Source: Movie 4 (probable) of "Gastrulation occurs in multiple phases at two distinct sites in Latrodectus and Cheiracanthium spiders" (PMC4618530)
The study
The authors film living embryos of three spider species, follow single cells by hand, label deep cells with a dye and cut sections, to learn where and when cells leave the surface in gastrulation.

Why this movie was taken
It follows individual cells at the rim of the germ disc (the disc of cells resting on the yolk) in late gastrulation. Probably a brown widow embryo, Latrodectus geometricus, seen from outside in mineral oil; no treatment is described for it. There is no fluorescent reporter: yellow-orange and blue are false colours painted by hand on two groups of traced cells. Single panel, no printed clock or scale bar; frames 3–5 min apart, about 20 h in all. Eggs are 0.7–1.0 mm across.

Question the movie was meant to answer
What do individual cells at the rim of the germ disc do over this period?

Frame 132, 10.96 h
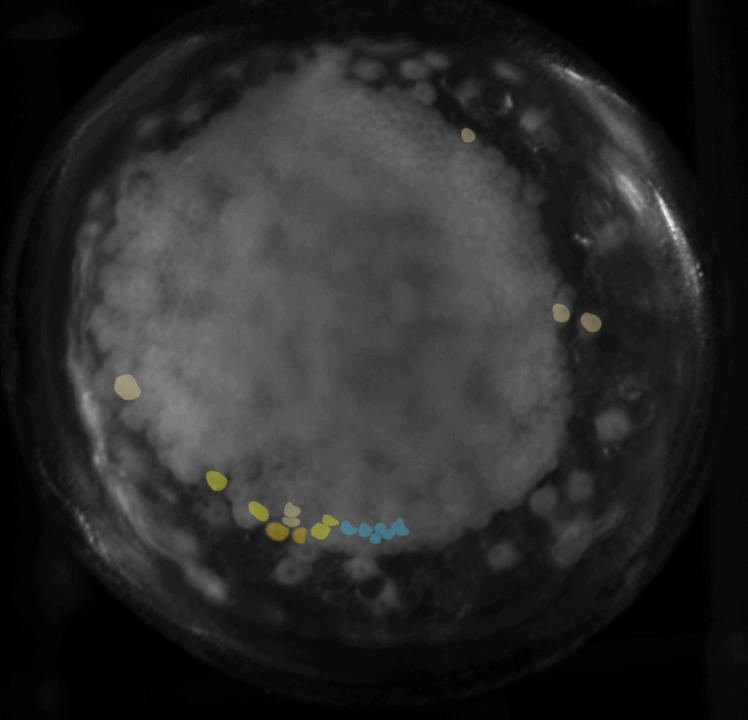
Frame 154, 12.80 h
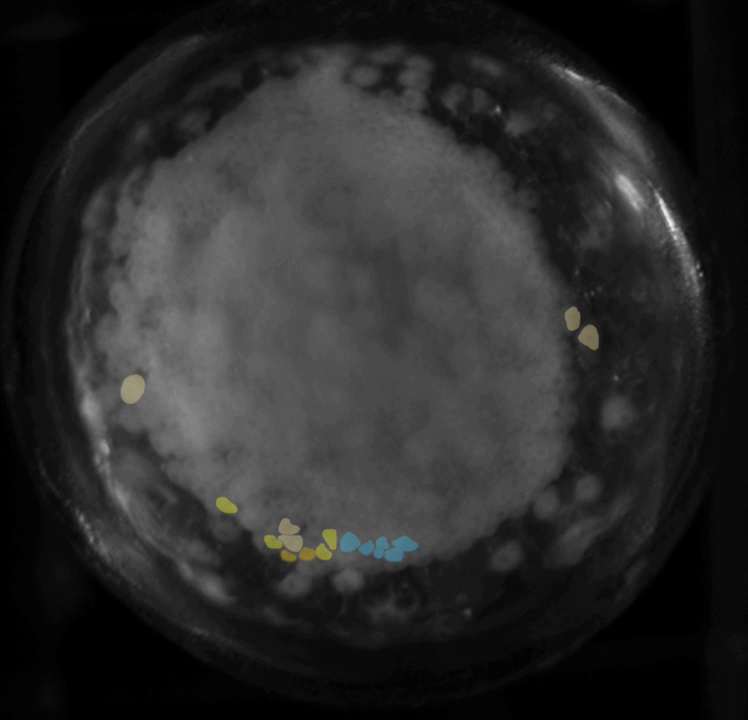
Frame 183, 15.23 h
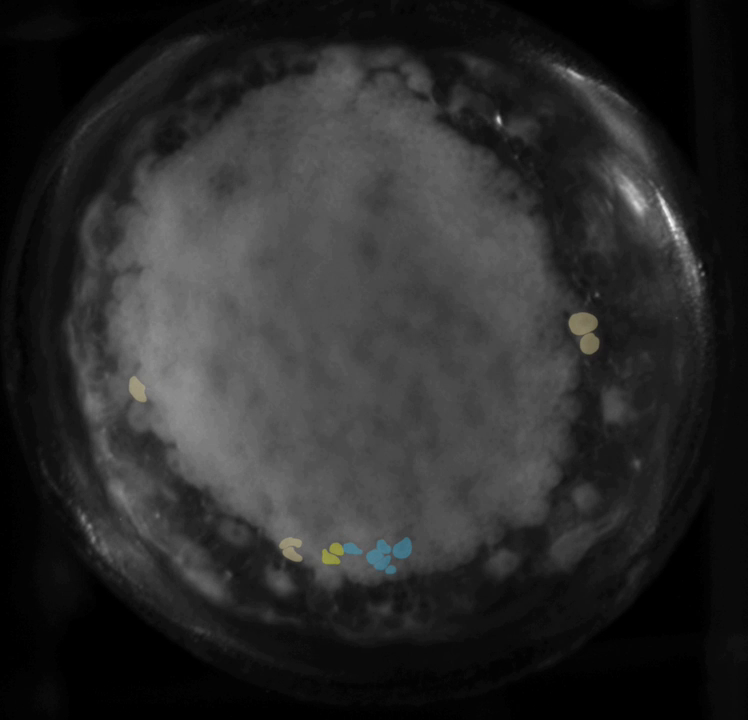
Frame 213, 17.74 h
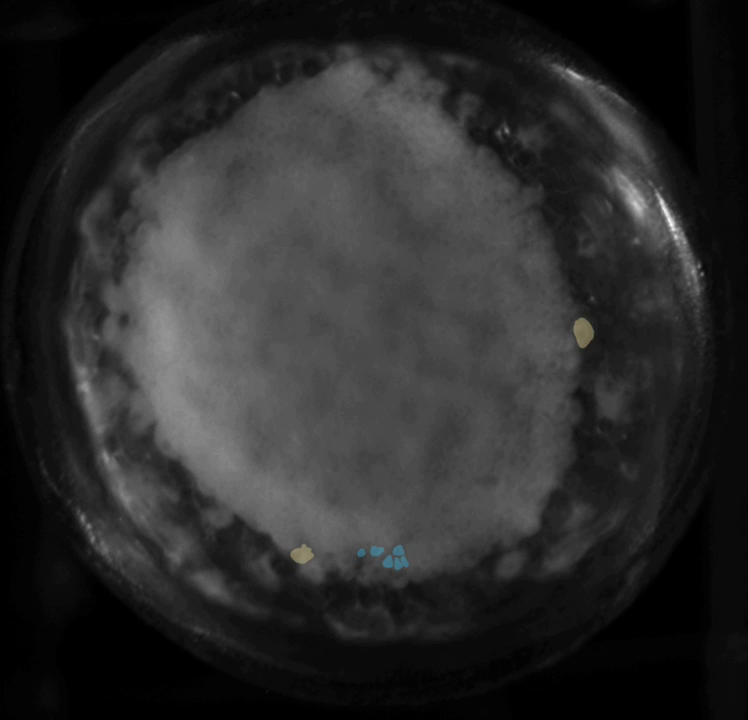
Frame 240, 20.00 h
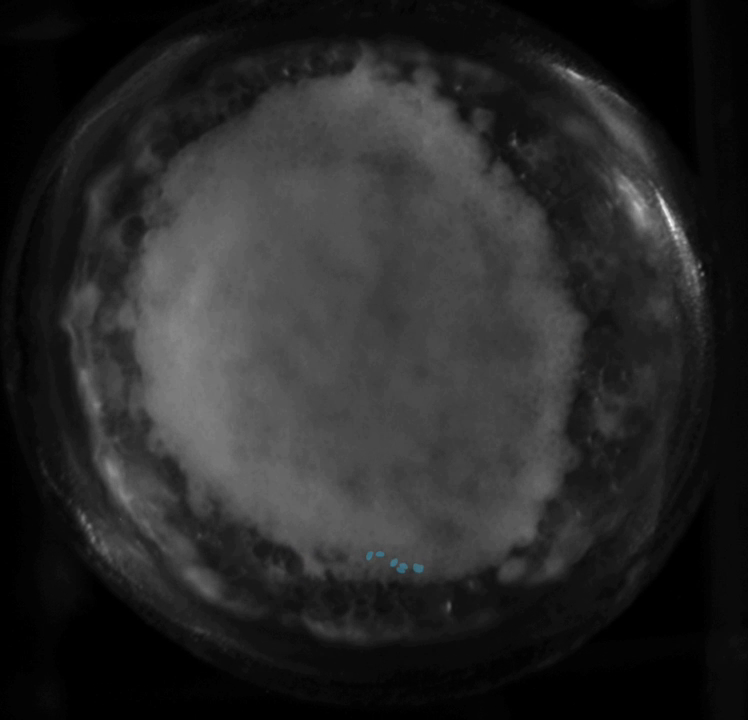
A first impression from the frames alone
The 'persisting' cells end the movie as specks, all shrinking together. Seen: the six cluster cells have fairly broad faces at 18.8-19.4 h, but at 20.00 h all six are tiny, separated patches. They are then about as small as first-group cells were shortly before those vanished. Foreshortening as the cluster nears the edge of the view should flatten faces in one direction only, so it seems too weak an explanation. Inference: the cluster may be starting a late, collective ingression, or it may be in another reversible contraction. 'Stays outside' is therefore cut off by the end of the movie. Earlier shrinkage of this cluster reversed, and the outlines are drawn by hand, so caution is needed.

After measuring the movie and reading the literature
Six "staying" cells shrink as film ends
In one spider embryo, six hand-coloured cells that the authors list as staying on the surface are drawn at less than half their size over the last 40 minutes of the film, but none disappears and nothing in the raw picture settles whether they are contracting, sinking in or just being drawn smaller.

In this film of one brown widow embryo, six blue cells near the germ-disc rim stand for cells that stay outside while yellow neighbours sink in. The first reader saw the blue cells end as specks. For the painted shapes that is correct: 6 of 6 shrink, and total area, steady until frame 232, falls 54% in eight frames, or 40 minutes. The fall holds at four colour thresholds and is the steepest in the film. Shrinkage is almost equal in both directions, so tilting towards the edge of the view is not the cause; position, focus and overlay colour do not change.

What the cells themselves did is untested. The outlines were drawn by hand, no later or unpainted frames are supplied, and my attempt to check outlines against borders in the surrounding tissue failed its own control. Tighter drawing and real contraction both remain open, at roughly even odds.

If the shrinkage is real, it need not mean departure. The same cluster lost about 58% between frames 180 and 210, yet all six cells remained 2.5 hours later and had partly widened. Two faces nearly as small as the final ones were followed by larger ones. In the last two frames the area levels off, the centres of the six do not draw together, and 0 of 6 disappear. Against this, recovery from the first drop was incomplete, so the record also fits stepwise narrowing. All four yellow sites that reached this size vanished within about 40 minutes. Ingression is therefore less likely, not excluded.

The other films help little. One of three, from black widow, ends with blue shapes that shrink and separate while a cell divides; another shows no terminal shrinkage; the third was not measurable. No second brown widow film is available.

The paper's Figure 6 already draws the smaller patch at 1180 minutes, without comment, and its text says rim cells leave individually. In mouse, cell faces fluctuate and shrink in steps before ingression, singly or in small groups, so contraction here would be a further case of a known behaviour. What remains is a caveat: for these six cells, "persisting" is shown only up to the last frame, when their outlines are at their smallest.

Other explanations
1. Outlines merely drawn tighter as borders of small, crowded cells become unreadable (about 35%). FOR: hand tracing; 6 of 6 shrink together, equally in x and y, about fixed centres; I could not see borders in the enhanced unpainted rim. AGAINST: smooth fall over eight frames, not one jump; a distant yellow cell accepted as ingressing shrinks at its own site in the same frames, 208 to 0 px2 over 233-240 (this could be either biology or drawing); the late paint edges do sit beside a darker band, though that test is not valid.
2. Start of a collective ingression (about 18%). FOR: final size matches that from which 4 of 4 yellow sites vanished; it is a second step down after an unrecovered first. AGAINST: 0 of 6 cells vanish; centres do not converge; area plateaus in the last two frames; authors report only individual ingression.
3. Rounding before division (about 5%): no division seen in frames 232-240, but the film stops.
4. Foreshortening, drift, focus or display change (about 2%): rejected.

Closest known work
Nearest for this site: PMC4618530 (source, opened in passages). Same embryo, same cells, called persisting; shrinkage drawn in Fig. 6 but not discussed.
Nearest for the behaviour: PMC10171865 (opened in passages). Mouse streak cells oscillate in area, then shrink in pulses and ingress over 25-90 min: 48% singly, 52% in pairs or occasionally threes and fours. Same: small faces, stepwise area loss, similar time. Differs: membrane reporter, asynchronous neighbours; here six hand outlines shrink together and none leaves.
PMC4982120 (opened in passages): Parasteatoda germ-disc cells shrink as the disc condenses, at an earlier stage, across the disc.
Not opened: PMC3141654 (abstract only). The Parasteatoda clone-tracking paper (source ref. 29) was not found.
Left as new: only the measured, joint 54% fall in the outlines of six "persisting" cells in one embryo.

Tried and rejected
First ring-darkness test: biased by bright paint in its background. Repaired version with paint masked: failed its early-frame control, and its late values lean against my earlier preference for a drawing artefact, so I withdrew that as first choice. Old-outline test: no significant result, slight lean the other way. Coarse chroma areas replaced by 3x interpolated masks. Watershed splitting gave 5 or 7 pieces in some frames, so group totals carry the argument. Rim fine-contrast tests focus, not border visibility. First plotting script failed, rerun in a check.

